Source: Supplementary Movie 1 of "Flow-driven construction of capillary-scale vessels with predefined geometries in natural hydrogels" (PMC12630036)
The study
The authors use a femtosecond laser to cut hollow channels in natural hydrogels inside microfluidic devices, seed human umbilical vein endothelial cells (HUVECs) on one side of the gel, and study how the cells occupy the channels with or without applied flow.

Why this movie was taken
To follow individual cells in a straight channel 20 µm in diameter (collagen gel, as far as the text indicates) under static conditions, with equal medium volumes in the reservoirs. Label-free phase contrast, 20× objective; no fluorescent marker. The strip appears to be adjoining fields joined side by side along one channel, not separate conditions. The seeded side is probably at the left. The methods give one image every 15 min for 24 h, from day 2 to day 3 after seeding; the file has more frames than this implies, so time per frame is uncertain. No clock or scale bar is visible.

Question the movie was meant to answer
How do the cells in and around the channel move, and how does their arrangement change over time, without applied flow?

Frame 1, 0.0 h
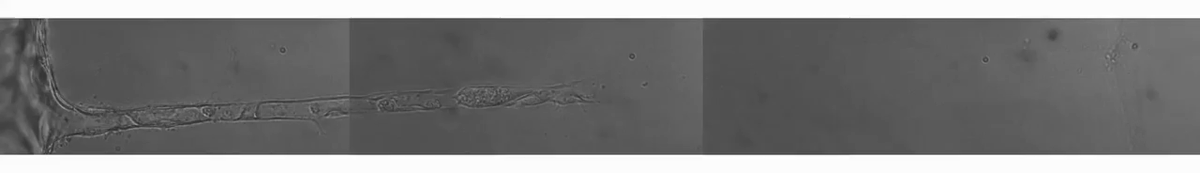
Endothelial cells line blood vessels, and in a sprout they advance as a connected file, with leading cells pulling on the matrix through integrins and actomyosin while followers stay joined through VE-cadherin. Here HUVECs meet collagen with a path already cut for them, so they need not digest a tunnel and can crawl along a wall that confines them to roughly one or two cell widths. With reservoirs level there should be little sustained flow or shear, so the movie asks what crowding, contact and guidance alone make the cells do.

By this first frame, probably two days after seeding, the cells have already colonised about half of the visible path. Elongated cells crowd the presumed seeded side and border the gel face, and they continue around a flared, rounded mouth into the channel; traction or matrix remodelling may have widened that entrance. Inside, cell outlines follow one another in a nearly continuous file, thicker and more crowded toward the front, which ends in fine, tapering processes, probably protrusions of the leading cells. Beyond them no cells are evident along the path, and the empty channel itself has too little contrast to trace. One thin process leaves the file sideways, possibly an attempt to invade the gel. Whether an open lumen exists cannot be judged from this view.

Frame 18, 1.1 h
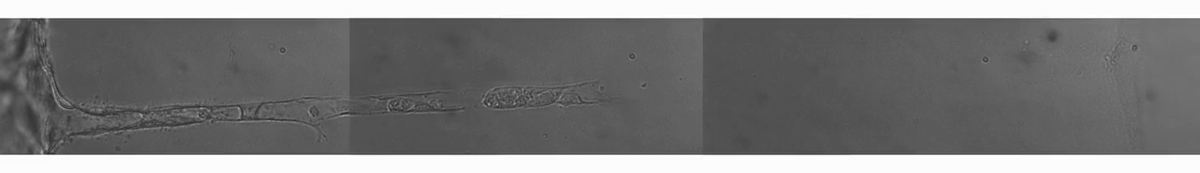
The front group is separating from its followers, because the large granular cell at its rear crawls forward faster than they do. Its rear draws forward by more than one channel width, mostly late in the interval, and its front edge advances by almost as much, so the cell moves as a whole rather than merely contracting. Ahead of it, one or two flatter bodies, probably cells spread on the wall, and their leading processes barely advance. The granular cell therefore closes up on its own front neighbours, and this is not simply a file led by pulling tip cells. A passive push by residual flow fits poorly, since it should carry the cells on both sides of the gap alike. The junction behind this cell was probably weak or already lost. The cells behind the gap extend fine processes into it and edge forward, though more slowly than it opens.

Farther back, the side process lengthens and forks, strengthening the case that this cell is probing the gel. Cell outlines near the mouth keep shifting and the occupied strand there becomes slimmer, suggesting that the cells are stretching or rearranging; whether new cells are entering is unclear.

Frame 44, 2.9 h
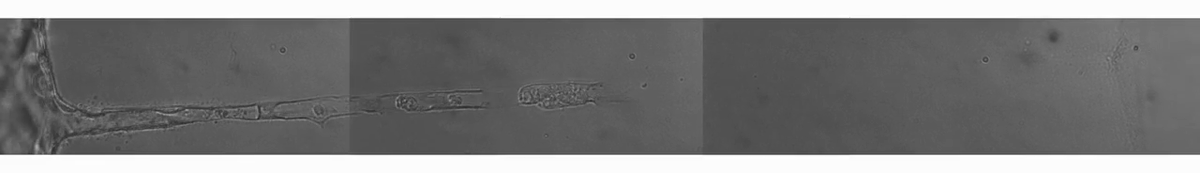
The granular cell now climbs up against and over the flatter cells ahead, which hold their place. Its rear advances by about two channel widths, and its granular cytoplasm spreads alongside the flatter outlines until by 2.9 h the two are stacked side by side, with one lobe pressed to a wall. The leading processes extend slightly until about 2.3-2.6 h and then partly withdraw, so the group becomes shorter and more compact. This fits a motile cell moving up inside a group whose front has stalled; contraction of the granular cell's rear probably contributes.

The followers send thin processes along both sides of the channel. Near 2.0 h one nearly bridges the gap to the front group's tapered rear, but the gap reopens, so any contact was brief or too weak to couple them. Their two rounded, granular regions, possibly perinuclear, move forward and apart, suggesting stretching or two cells separating. A transverse border farther back, probably a cell-cell boundary, also advances by about one channel width.

The side process shrinks and is almost gone by 2.9 h, mostly late: this gel probing failed to become a branch. Beside the gel face, a rounded outline appears; it may be a cell rounding up, but no division is visible.

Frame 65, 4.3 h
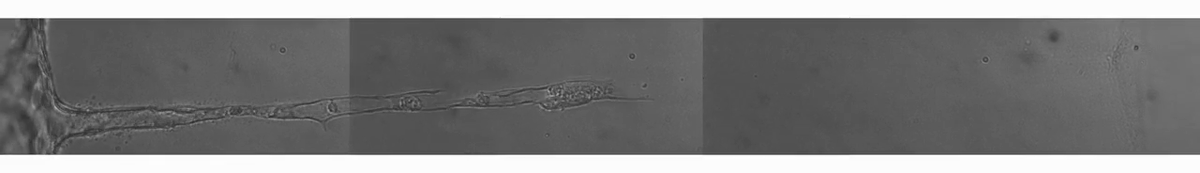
The followers now reconnect the file: thin processes cross the gap and, unlike the brief approach near 2.0 h, stay against the front group's rear. The process along one wall grows fastest between 2.9 and 3.6 h, covering nearly three channel widths; the one along the opposite wall arrives by about 4.0 h. The front group is now two bodies lying side by side: the granular cell and, pressed to one wall, a flatter cell that was probably ahead of it at the start. The granular cell's rear draws level with the flatter cell's rear by about 3.8-4.0 h and then nearly stops, while the group's leading process lengthens slightly. Contact may restrain the granular cell, perhaps through new cadherin junctions, although slowing could be coincidental and adhesion is not directly visible.

The forward granular region of the followers moves more than one channel width, mostly after contact, while the one behind barely moves. A break opens between their outlines along one wall, so these are probably two cells partly separating rather than one stretching cell. Closing one gap thus strains the next link.

The rounded cell at the gel face elongates again after 3.6 h; two daughters cannot be distinguished, so temporary rounding fits as well as division.

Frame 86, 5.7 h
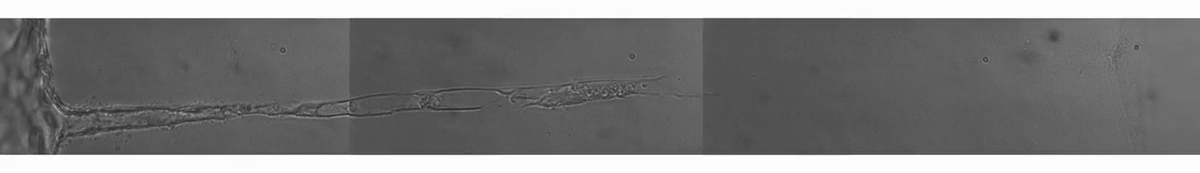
The granular cell overtakes its flatter neighbour and becomes the leader. Its body slides ahead along one wall by more than a channel width, mostly after 4.6 h, while the flatter cell's rear stays where it was, so by 5.7 h the flatter cell lies behind it. Such exchange of position is common in sprouts, where endothelial cells overtake one another even at the tip (PMC6594931). The new leader then sends processes forward, one extending about three channel widths past its earlier tip. The earlier stall at the front was therefore temporary; the change of leader, renewed contact or spontaneous protrusion cycling could each explain it.

The break in the file shifts back one link. The forward follower draws in its rear and its rounded body moves up to the flatter cell, which leaves a gap behind it, clearest at about 5.0 h. The next cell answers with paired processes along opposite walls: its granular region moves about one channel width, mostly between 4.6 and 5.2 h, then stalls while the processes keep lengthening. One appears to reach the forward cells by 5.7 h; the other still ends in the gap. Links seem to be lost and remade rather than held, although junctions are not directly visible.

Farther back, the remaining side spur disappears by 5.2 h. Cells rearrange along the gel face, but entry into the channel is unclear.

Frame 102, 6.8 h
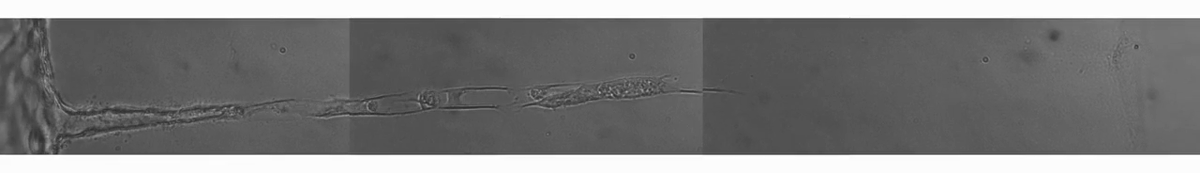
The new leader draws ahead of the cell it has overtaken, while the strain moves farther back along the file. Its granular body advances about one and a half channel widths and its leading process reaches on, whereas the flatter cell behind it stays spread on one wall with its tail in place; by 6.2-6.5 h a distinct border separates the two. Protrusion and rear advance are thus well matched in the leader, but the front cells are not moving as one unit. The forward follower's rounded body, probably its nuclear region, advances about one channel width and comes to lie beside the flatter cell's rear.

The next cell reaches along both walls while its granular region stays put. Its contact with the forward cells is again unstable: one process breaks contact by 6.0 h, nearly reconnects at 6.2-6.4 h, then is left behind as the follower's rear retracts. A concave border between the paired processes at 6.8 h suggests that the cell spreads along the walls, but does not establish a lumen.

Behind it, another rounded, possibly nuclear body advances about one channel width and its cell's rear follows. The link to the nearly stationary crowded strand becomes thin and faint, so pulling by forward cells outpaces replacement from behind. Cells shuffle at the gel face without clear entry.

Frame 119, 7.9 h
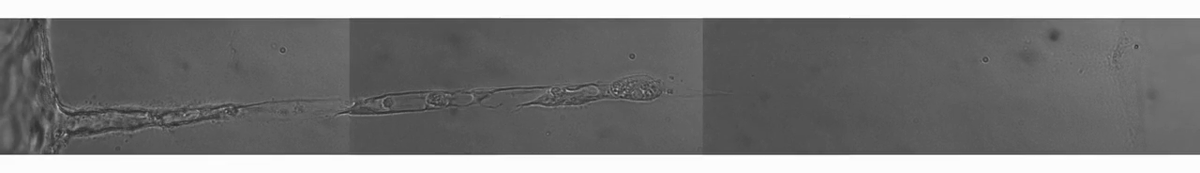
The leading cell loses its polarised shape just as the cells behind it close the gap. Until 7.7 h it stays elongated, its granular body creeping forward while its leading process holds or shortens slightly. By 7.9 h the body is a smooth oval: its front has pulled back by most of a channel width, leaving small remnants and a fainter thread that is probably a retraction fibre. Such abrupt rounding suggests adhesion loss with cortical contraction. Early mitosis or injury could look similar; neither division nor blebbing is visible. The flatter cell it overtook does not share the change and stays spread along one wall.

The follower's rounded body keeps advancing, mostly late, over this flatter cell, and a clear curved pocket grows between it and the leader. This could be a vacuole or an intercellular space, not proof of a lumen. The next cell's process along one wall lengthens about two channel widths and appears to reach the forward cells by 7.9 h; its partner barely extends. Farther back, another rear advances about one channel width until 7.4 h, then stalls while a thin process from the crowded strand reaches it, partly restoring the file. Cell entry at the mouth remains unclear.

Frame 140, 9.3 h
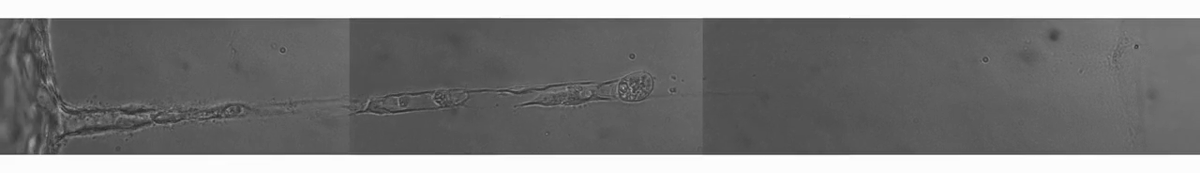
The leader remains rounded and stalled while the cells behind keep moving, so the file compresses at its front and stretches farther back. Its body shrinks from an oval to nearly a sphere by about 8.6 h and then hardly moves, while the thread and remnants ahead stay put, as expected of retraction fibres still anchored to collagen. With no division or blebbing visible after more than an hour, neither stalled mitosis nor injury is settled.

The follower's rounded body advances more than one channel width, mostly after 8.4 h, closing on the leader. The pocket between them narrows and changes shape, favouring an intercellular space over a stable vacuole.

The next cell loses its process along one wall but keeps a long strand along the other. Its rear rounded body advances by nearly a channel width and its rear follows, largely after 8.6 h; one adhesion track evidently suffices for traction. The rounded body in front gains about half as much and then slips back slightly, as a small clear compartment appears just ahead of it. The crowded strand barely moves, leaving its link thin. At the mouth, cells rearrange without clear entry.

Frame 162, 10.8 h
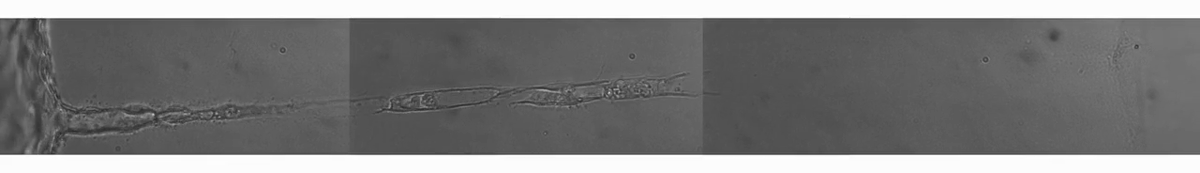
The leader ends its rounded phase and repolarises, which argues against lethal injury and makes mitosis more likely. It stays nearly spherical until about 9.8 h, then by 10.1 h appears as two unequal lobes, a granular one and a clearer dome facing forward. By 10.3-10.5 h it flattens into irregular granular masses, and by 10.8 h it sends processes along both walls, about two channel widths past its old front and beyond the remnants left earlier. Cytokinesis and respreading would explain this sequence, but a large bleb followed by re-adhesion could too. Dividing tip cells in zebrafish sprouts also round up and bleb (PMC4610218), so a bleb would not exclude mitosis; no mitotic figure or clear pair of daughters is visible.

In the next cell group, the clear, smooth-bordered compartment grows steadily to about three and a half channel widths long. The granular body beside it shifts backward by over half a channel width while the group's rear advances by more than one, so the two rounded bodies crowd together. This suggests vacuole expansion or an early lumen space, though wall-spread cells could enclose a similar gap. Its front nears the forward cells' stationary rear, shortening their connection. The crowded strand barely moves, so the link behind stretches; entry at the mouth remains unclear.

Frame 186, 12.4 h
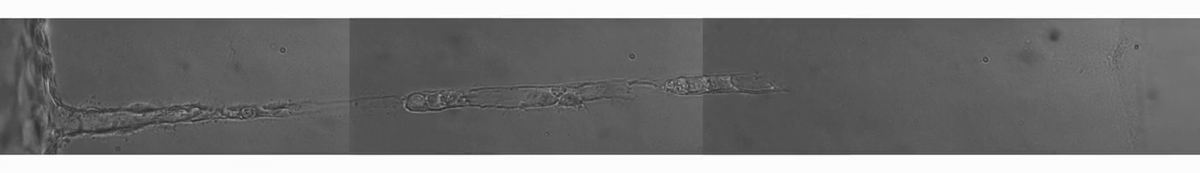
The repolarised leader now crawls away, moving the weak link forward to the join behind it. Wall-following processes extend first, gaining about two channel widths by 11.3 h and nearly four by 12.4 h; the granular body follows by about three. By 12.1-12.4 h the rear has released, leaving only a thin strand to the follower, whose granular body, now merged with the overtaken wall-spread cell, barely moves. This full recovery further weakens the injury explanation, but mitosis remains unproven. The near-identical 11.6 and 11.9 h images are one repeated image, so they do not establish a pause.

The next group's clear compartment shortens by 11.6 h and is largely occupied by granular material at 12.1 h, so it was not a stable lumen. Its rear draws forward and rounds, perhaps through contraction, while its front merges with the follower's outline. By 12.4 h another clear space lies between their wall-spread borders, favouring changing cell gaps or vacuoles.

Nearer the mouth, the crowded strand's constriction shifts forward by about a channel width or more, and its rounded body creeps ahead. The supply is rearranging, but entry remains unclear.

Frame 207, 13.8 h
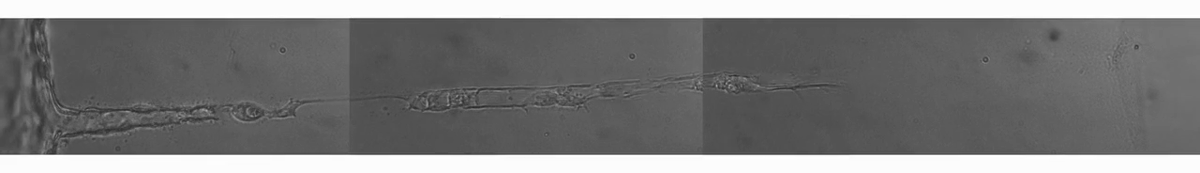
The leader narrows from a wall-filling block into a polarised spindle, and the follower rebuilds the link behind it. The leader's paired front processes give way to one long process that extends about three channel widths, somewhat more than half of it by 13.3 h, while its granular body advances more slowly. A thin strand along one wall bridges the widening gap at 13.1-13.3 h. By 13.5 h the follower also reaches along the opposite wall to the leader's rear, through a slender region that lies ahead of its granular body; that body barely moves.

Between the next group's granular regions and the follower's body, a smooth-bordered clear compartment about three channel widths long persists from about 12.7-12.9 h. It is steadier than the earlier ones, so an early lumen or large vacuole is plausible, though unproven. Fine side spikes probably probe the collagen.

At the crowded strand's front, a cell contracts into a lemon shape from 13.3 h and nearly detaches from those behind, while its forward thread persists. Early mitotic rounding is possible. Around the mouth, elongated outlines lengthen along the bend, the clearest hint yet of entry, though no cell body is seen crossing.

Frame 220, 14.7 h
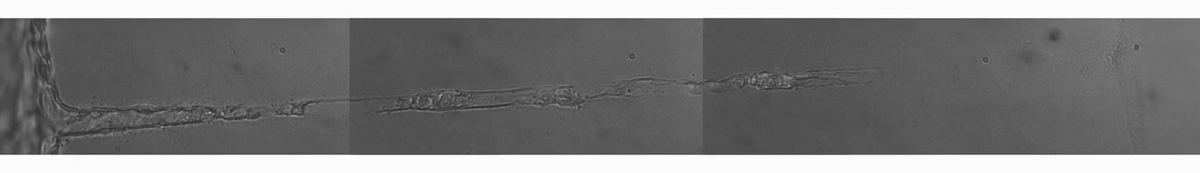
The cell that contracted at the strand's front now respreads and rejoins its neighbours. It is almost round and nearly isolated at 14.2 h, then becomes irregular and granular by 14.4 h, and by 14.7 h granular outlines run almost continuously to the strand's tip. Rounding for roughly an hour followed by quick spreading fits mitosis, but two daughters cannot be distinguished, so reversible contraction remains possible.

The next group reaches backward, toward the seeded side: a process extends from its rear along one wall by about two channel widths, while the thin strand along the other persists. Wall guidance evidently permits protrusion in either direction. The clear compartment persists, although its rear border becomes less distinct.

The leader's body advances about two channel widths. Its single front process splits by 14.4 h into processes along both walls, and a small round body becomes visible at its rear. The follower begins to come apart: its spiky granular body stays put, and by 14.2 h it loses one wall's connection to the slender region ahead, which remains strung to the leader by a stretched, partly faint link. The 14.4 and 14.5 h images are one repeated image and show no pause. Cells keep sliding around the mouth's bend; entry remains unconfirmed.

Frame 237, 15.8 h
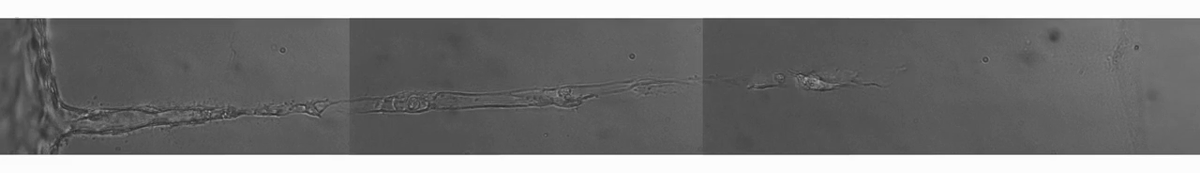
The leader now breaks its link to the cells behind. It first releases one wall: by 15.1 h its granular body tapers diagonally onto the opposite wall, suggesting that one adhesion track now carries most of the traction. The body advances about two channel widths, fastest by 15.3 h, while the leading process barely gains ground. The rear strand holds until 15.4 h, then by 15.6 h ends freely and draws forward. Failed adhesion under tension, or active rear release, would explain this. A small round body trails the leader; it may be a tail swelling, cell fragment or small daughter.

The follower divides its fate. Its slender front piece creeps ahead by about one channel width without closing the gap, while its spiky granular body stays anchored and now forms the front of the next group. The moving piece, probably a separate cell though a fragment is possible, is the follower from here on.

In the next group, the clear compartment lengthens from about four to over five channel widths, partly because the rear granular bodies shift backward after 15.6 h. Opposed movement can therefore enlarge this possible early lumen, though its connectivity is unknown. The crowded strand's tip advances about one channel width, shortening the link to this group. Small clear spaces behind the tip come and go; entry at the mouth remains unconfirmed.

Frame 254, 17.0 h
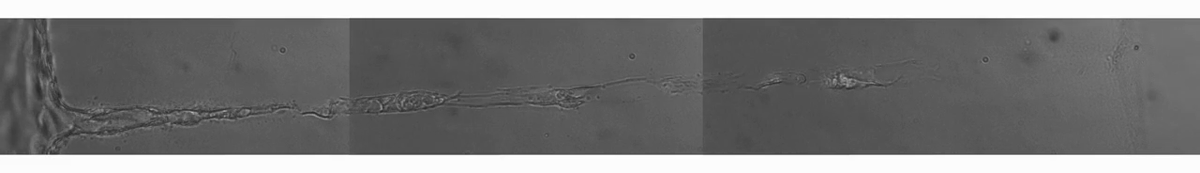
The leader keeps crawling alone, and the small body behind it now behaves like a moving cell rather than debris. The leader's granular body and its processes along both walls advance about two channel widths, mostly after 16.2 h. The trailing round body belongs to a slender, tapered structure that also creeps forward, then slips back slightly after 16.8 h as the leader pulls away. This favours a small cell, perhaps a daughter of the earlier rounding, but a motile fragment remains possible. The follower speeds up, its granular body advancing about two channel widths and its fine processes nearly reaching this structure. It leaves a thin strand to the anchored spiky body behind.

In the next group, the rear granular bodies reverse direction and form a spindle that pushes into the clear compartment. The compartment shortens by at least one channel width, so the earlier enlargement did not secure a lumen. This group's rear border also spreads backward to meet the crowded strand's tip, while a narrow break appears behind that tip by 16.8 h: again one link is gained as another weakens. Entry remains unconfirmed.

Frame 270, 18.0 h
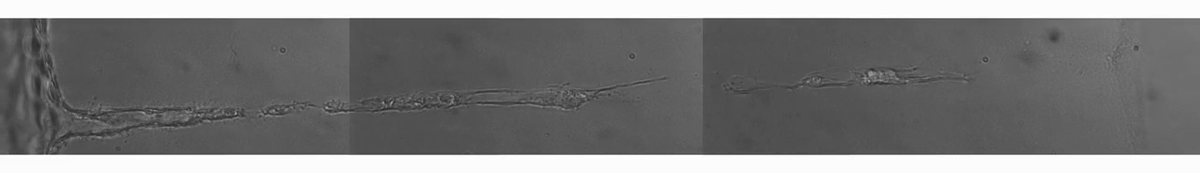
The forward cells now release the rest of the file, which breaks into separate pieces. By 17.3 h the thin strand behind the follower ends freely. The follower's rear then draws forward by about two and a half channel widths in total, fastest after 17.3 h, and condenses into a small knob, as expected of actomyosin contraction after adhesion loss. The next group extends its free process by only about one channel width, so the gap stays open.

The leader reaches ahead by nearly three channel widths and its granular body follows by nearly two. By 18.0 h a thin strand joins it to the oval body behind. That body, possibly a nuclear region, also connects to the shortened rear, so my separate small cell may instead be part of the follower.

The crowded strand first closes the earlier break by 17.3 h, then loses continuity nearer the mouth from 17.8 h, leaving short granular segments. Pulling probably exceeds replenishment again. The next group's rear bodies spread into a slimmer row, while its clear compartment persists. Cells shift around the mouth, but entry remains unconfirmed.

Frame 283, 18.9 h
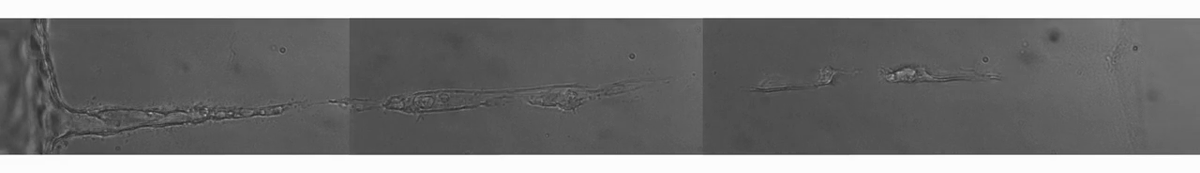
The leader breaks its renewed link, while farther back the file again mends one join and loses another. The leader's granular body and front process each advance roughly one and a half to two channel widths. By 18.6 h the thin strand behind it has parted, and a fine process from the follower's irregular body reaches into the gap without clearly bridging it. This body stays joined to the long rear as that shortens, strengthening the case that it is the follower's nuclear region rather than a separate small cell.

In the next group, the rear bodies form a spindle that pushes into the clear compartment, while the front granular body slips slightly backward. The compartment largely fills by 18.9 h, so despite persisting for hours it was probably an intercellular gap rather than a stable lumen.

The crowded strand rejoins its detached segment by 18.6 h, but a gap opens just ahead by 18.9 h as the group's rear draws forward, probably under tension. Neighbouring images repeat in pairs, so apparent pauses mean little. Cells slide around the mouth; entry remains unconfirmed.

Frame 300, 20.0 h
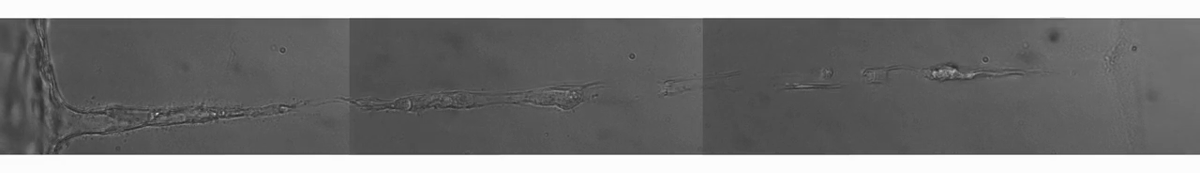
The front half of the file now divides into more separate moving pieces, while its rear join is restored. The leader keeps crawling alone, its body and leading process each advancing about two channel widths. From 19.3 h the follower's body comes apart: an irregular, flattened piece moves about two channel widths after the leader, a small round body stays put, and the rear strand draws forward behind it. This weakens my reading of one intact follower; a small motile cell may be separating from it, or traction may be tearing off cytoplasm.

The next group also sheds a small granular piece between 19.3 and 19.4 h. It creeps forward with fine processes ahead, while the group's front granular body hardly moves, so a cell or motile fragment is breaking away.

Farther back, this group's rear spreads toward the seeded side, and a thin strand again links it to the nearly stationary crowded strand. Cells shift along the mouth's bend, but entry remains unconfirmed.

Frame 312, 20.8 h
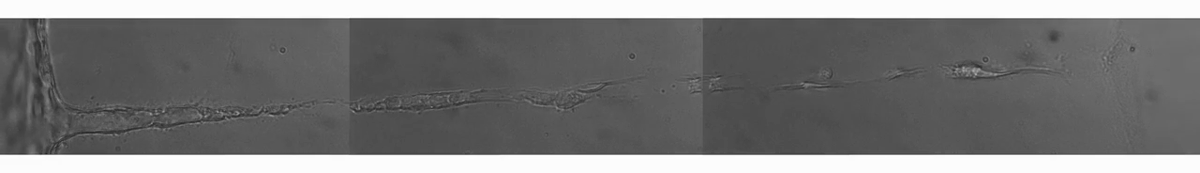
The separated pieces now polarise and crawl on their own, which favours motile cells over torn cytoplasm, although small fragments can also crawl and no nuclei are resolved. The irregular piece behind the leader narrows by 20.3 h into a spindle and follows by about one channel width. The leader's body advances slightly farther, its leading process reaching ahead fastest by 20.8 h. The follower's rear strand, previously drawing forward, thickens and reaches forward by more than two channel widths, its thin tip just touching the spindle by 20.8 h, while the small round body beside it stays put.

In the next group, the front cell regains protrusive drive: its process lengthens by about two channel widths, mostly from 20.4 h, while its granular body flattens without advancing. The piece it shed moves ahead about one and a half channel widths, so the gap remains. The rear bodies spread into a slim row, leaving a narrow connection to the front body and little clear compartment.

The crowded strand's tip creeps forward about one channel width, yet its link becomes faint. Elongated outlines slide around the mouth's bend, consistent with slow recruitment, but entry remains unconfirmed.

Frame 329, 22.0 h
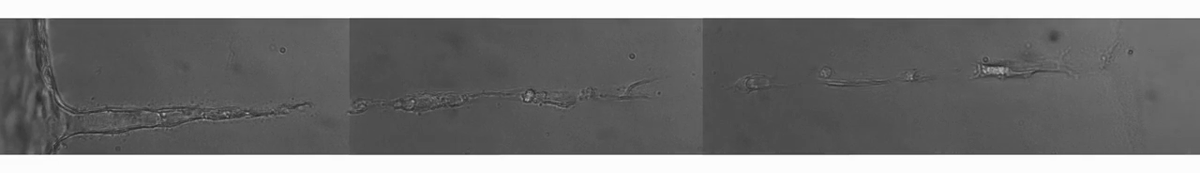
The file now breaks at its rear again, while the detached cells ahead regroup only briefly. The link between the crowded strand and the next group persists at 21.3 h but is gone by 21.5 h. Both ends then stay apart by about two channel widths, with slight recoil of the strand, as expected when adhesion fails under tension.

The thin contact between the follower's rear strand and the small cell or fragment ahead thickens into a join by 21.3 h. That piece then rounds and creeps forward as the strand's own rear shortens. The piece shed by the next group advances about two channel widths, spreads across the path by 21.5 h, then compacts into an oval. It nearly touches the strand before the gap reopens.

The leader's body advances about one and a half channel widths, but its process barely lengthens, so its body closes up on a nearly stationary front. The next group's front process forks, while a round granular body appears behind by 21.5 h, possibly a bleb or rounding cell. A slender outline extends around the mouth's bend; entry remains unconfirmed.

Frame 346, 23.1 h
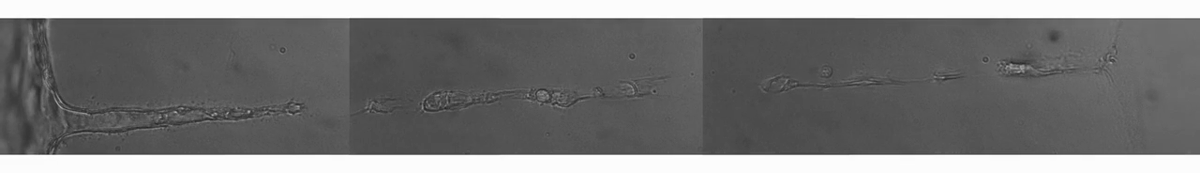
The leader's process now crosses the last stretch of channel to the opposite gel face, while the file behind it swaps links again. A faint thread approaches a granular patch already present on that face by about 22.6 h, and by 22.9-23.1 h the process appears continuous to it. At the same time fine lines fan out along the face from the contact point, and a loose particle just outside it shifts inward by about one channel width. The leader probably anchors there and pulls, although protrusions sweeping over the face would also move the particle, and whether the lines are cell processes or stretched collagen is unclear. The granular body follows by roughly one and a half channel widths.

The piece shed by the next group spreads, extends a process by 22.7 h and joins the follower's strand by 22.9 h. The strand's connection to the piece ahead stays thin and is again parted by 23.1 h as that piece creeps on. The small round body beside the strand never moves, so it is probably a detached remnant.

The next group's rear rounds smoothly and draws forward about one and a half channel widths, leaving a granular piece behind, as contraction after a broken link would do. The crowded strand's tip condenses into a knob without advancing. An oval body at the mouth's bend stays in place, so replenishment remains unconfirmed.

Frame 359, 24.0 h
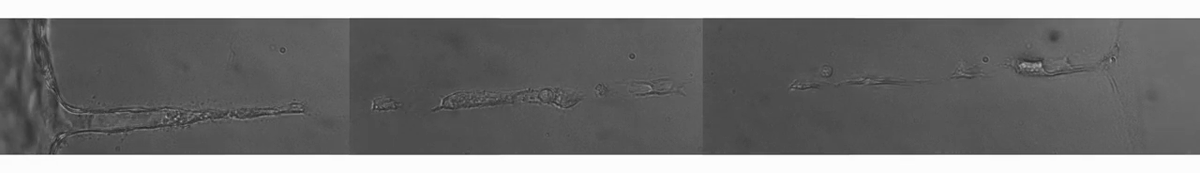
The file ends as detached cells and fragments rather than a connected sprout. The next group's front cell breaks its thin link by 23.6 h. Its processes then reach ahead about one channel width, leaving a small knob where the link was. Behind the break, the group's smooth, rounded rear tapers into a granular spindle and draws forward about one channel width, so the rounding at 23.1 h was brief.

The leader keeps its process directed at the opposite gel face and its body closes in by nearly one channel width, consistent with contraction against a front anchor. The last stretch of the process becomes faint, so the attachment may be weakening, yet the fine lines fanning along the face lengthen, which favours continued spreading or pulling there. The piece behind spreads and creeps forward without catching up. The previously rounded cell behind the follower's strand collapses into a small granular form and seems to lose its join.

The crowded strand's tip stays put. An outline elongates and slides along the mouth's bend, but entry remains unconfirmed. Without applied flow, forward crawling has evidently outpaced replenishment and cohesion, and no stable lumen could be established.

